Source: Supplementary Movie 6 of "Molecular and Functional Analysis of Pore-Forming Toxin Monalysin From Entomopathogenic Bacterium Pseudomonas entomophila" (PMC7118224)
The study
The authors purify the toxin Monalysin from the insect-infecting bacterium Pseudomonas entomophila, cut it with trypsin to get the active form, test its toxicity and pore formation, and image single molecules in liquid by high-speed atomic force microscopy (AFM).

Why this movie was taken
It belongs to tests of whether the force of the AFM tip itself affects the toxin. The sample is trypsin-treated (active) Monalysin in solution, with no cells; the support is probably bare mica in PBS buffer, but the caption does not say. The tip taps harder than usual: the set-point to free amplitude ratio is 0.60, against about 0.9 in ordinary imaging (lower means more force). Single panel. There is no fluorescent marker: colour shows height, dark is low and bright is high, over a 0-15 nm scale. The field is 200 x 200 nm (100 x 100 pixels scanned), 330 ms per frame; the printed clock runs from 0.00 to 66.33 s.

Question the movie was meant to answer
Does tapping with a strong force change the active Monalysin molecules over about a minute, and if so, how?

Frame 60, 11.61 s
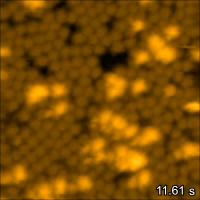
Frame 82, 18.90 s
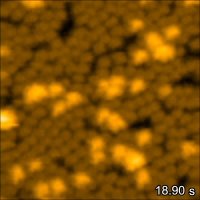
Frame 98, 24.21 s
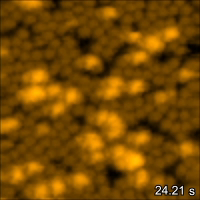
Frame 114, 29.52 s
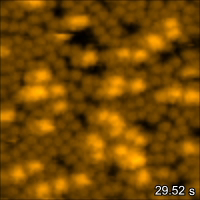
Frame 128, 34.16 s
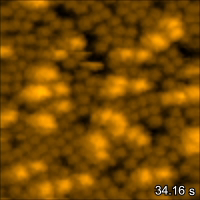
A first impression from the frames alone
Carpet discs may be climbing onto neighbours, so gaps and tall assemblies grow together. Seen: after about 12 s, tall coverage rises (about 14% to 22% in my notes) while low area also rises (a few percent to about 8%). Several gap enlargements sit next to a new tall unit. Between frames 47 and 53 a wide gap opens above the central cluster as the nearby upper-right group gains a large member. At about frame 114 a gap widens abruptly as a tall particle appears just above it. Between frames 150 and 156 the left end of the upper-right group becomes large beside the expanding opening. My notes mostly explained such gains as toxin carried in from elsewhere. Inference: part of the gain could be local conversion of single discs into two-high stacks, which would regenerate face-to-face pairing like that described for the pro-form. If so, hard tapping would drive restacking and not only removal. Tip broadening could inflate tall area, and material can cross the field edges.

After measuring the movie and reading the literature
Hard tapping: no local disc restacking detected
When the microscope tip taps hard on a sheet of toxin discs, holes and tall lumps both increase later in the movie, but across 66 new lumps the holes nearby grew no more than at random spots, so discs climbing onto neighbours is not supported as the main source.

What could not be tested comes first. No movie shows active toxin in this setting at gentle force, so the role of force is untested. The supplementary figure drawn from this movie could not be opened. Three named episodes and 66 gains come from one field.

Monalysin's inactive form is two stacked discs; trypsin separates them into single discs about 5 nm high. Here a packed sheet of single discs carries scattered taller particles under hard tapping. The first reader proposed that discs climb onto neighbours, so gaps and tall groups grow together.

The trend is half right. After levelling, gap area rises from about 1% to 8.5%, while tall area falls from 13.1% to 9.4% over the first 17 s and then reaches 15%. Fixed height cuts do not show the early area changes, but fixed-cut peak counts do fall early, 26.4 to 22.8. Later, tall peaks become more numerous, components do not, and components and edges broaden.

Local coupling fails. Around 66 gains, aligned to onset, extra gap growth was +11.4 px within 24 px (95% CI -4.9 to 24.2) and +5.9 px within 40 px (-15.3 to 25.1); 16 gains had at least 50 px extra gap and 13 at least 50 px less. One injected missing disc, fixed or wandering, gives 83-106 px. Thus at most about a quarter of gains could cost a nearby disc (inference). Around 103 gap openings no tall gain appeared.

Of the three episodes, one looks like relocation (frames 48-49), in one the gap was larger after the tall particle left, and one (153-154) fits the claim for a single scan.

Gains coincide with tall losses in 50 of 66 cases against 38 by shuffling (p = 0.007). The excess by distance is weak and uncorrected, and absent beyond 60 px. Relocation is therefore favoured, not shown; supply from solution remains open.

Tall peaks at about 9.2 nm are twice the carpet and below the pro-form's 12 nm, so some stacked active discs are possible. The authors call such spots in Fig 4G debris.

In Movie 5, hard tapping lowers tall area, though gains still occur. The nearest paper opened treats splitting and re-association of proteasome rings. What remains new is only a null result: the restacking reading is not supported.

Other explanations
Local climbing of carpet discs as main source: about 7%. For: tall peaks about 9.0-9.4 nm against carpet tops 4.1-4.6 nm, ratio near two, and below pro-form peaks (about 12.0 nm) on the same colour scale; frames 153-154; 16 of 66 gains with >=50 px extra gap. Against: 13 of 66 with the opposite; confidence limits allow at most about a quarter of gains to cost one nearby disc (upper limit 24-25 px against 100-106 px for one per gain). It could escape if the vacancy closes within a frame or spreads as many sub-threshold cracks.

Discs or stacks arriving from solution: about 15% as main source. It fits the heights and the absence of local loss; it cannot be told from transport across a 200 nm field.

Image broadening alone: about 8%. Fits component area and edge width; does not explain one-scan appearances or the rise in peak count.

Whole-field conservation: excess against deficit slope -0.8 to -1.8, against +1 for restacking, but levelling jitter alone gives a negative slope, so weak.

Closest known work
Nearest opened: PMC5684232, proteasome alpha7 double rings splitting into half-height single rings under high-speed AFM, with re-association of single rings discussed and blocked by alpha6. Same: stacked rings on mica, half-height logic, broader apparent width of taller objects. Differs: another protein, gentle tapping. Left as new here: only a null test of local restacking in a Monalysin carpet.

PMC7118224 (source, opened): pro-form stacks split by trypsin or hard tapping; trefoil members detach and re-bind. No account found of tall gains in Movie 6.

PMC7496922 (opened): tip disrupts streptavidin-biotin binding depending on scan rate and set-point. Same: scanning-driven unbinding. Differs: DNA origami sites.

PMC3182943 (opened): first Monalysin paper; AFM or stacking search words found nothing relevant.

PMC3835868 and PMC10077026: search listings only, not opened.

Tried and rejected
First positive control placed the vacancy directly in the averaged image and was too easy; redone with onset alignment, moving vacancies, a wider ring and block bootstrap. Counting carpet discs by local maxima: unreliable. Whole-field conservation: confounded by levelling. 4-8 nm metric: offset-sensitive. Carpet contrast as tip monitor: rose slightly. Frames 36, 204 and 206 have high local gap gain (p 0.00-0.02), about what 66 tests give by chance. Movie 2 event count: not a measure of stacks.

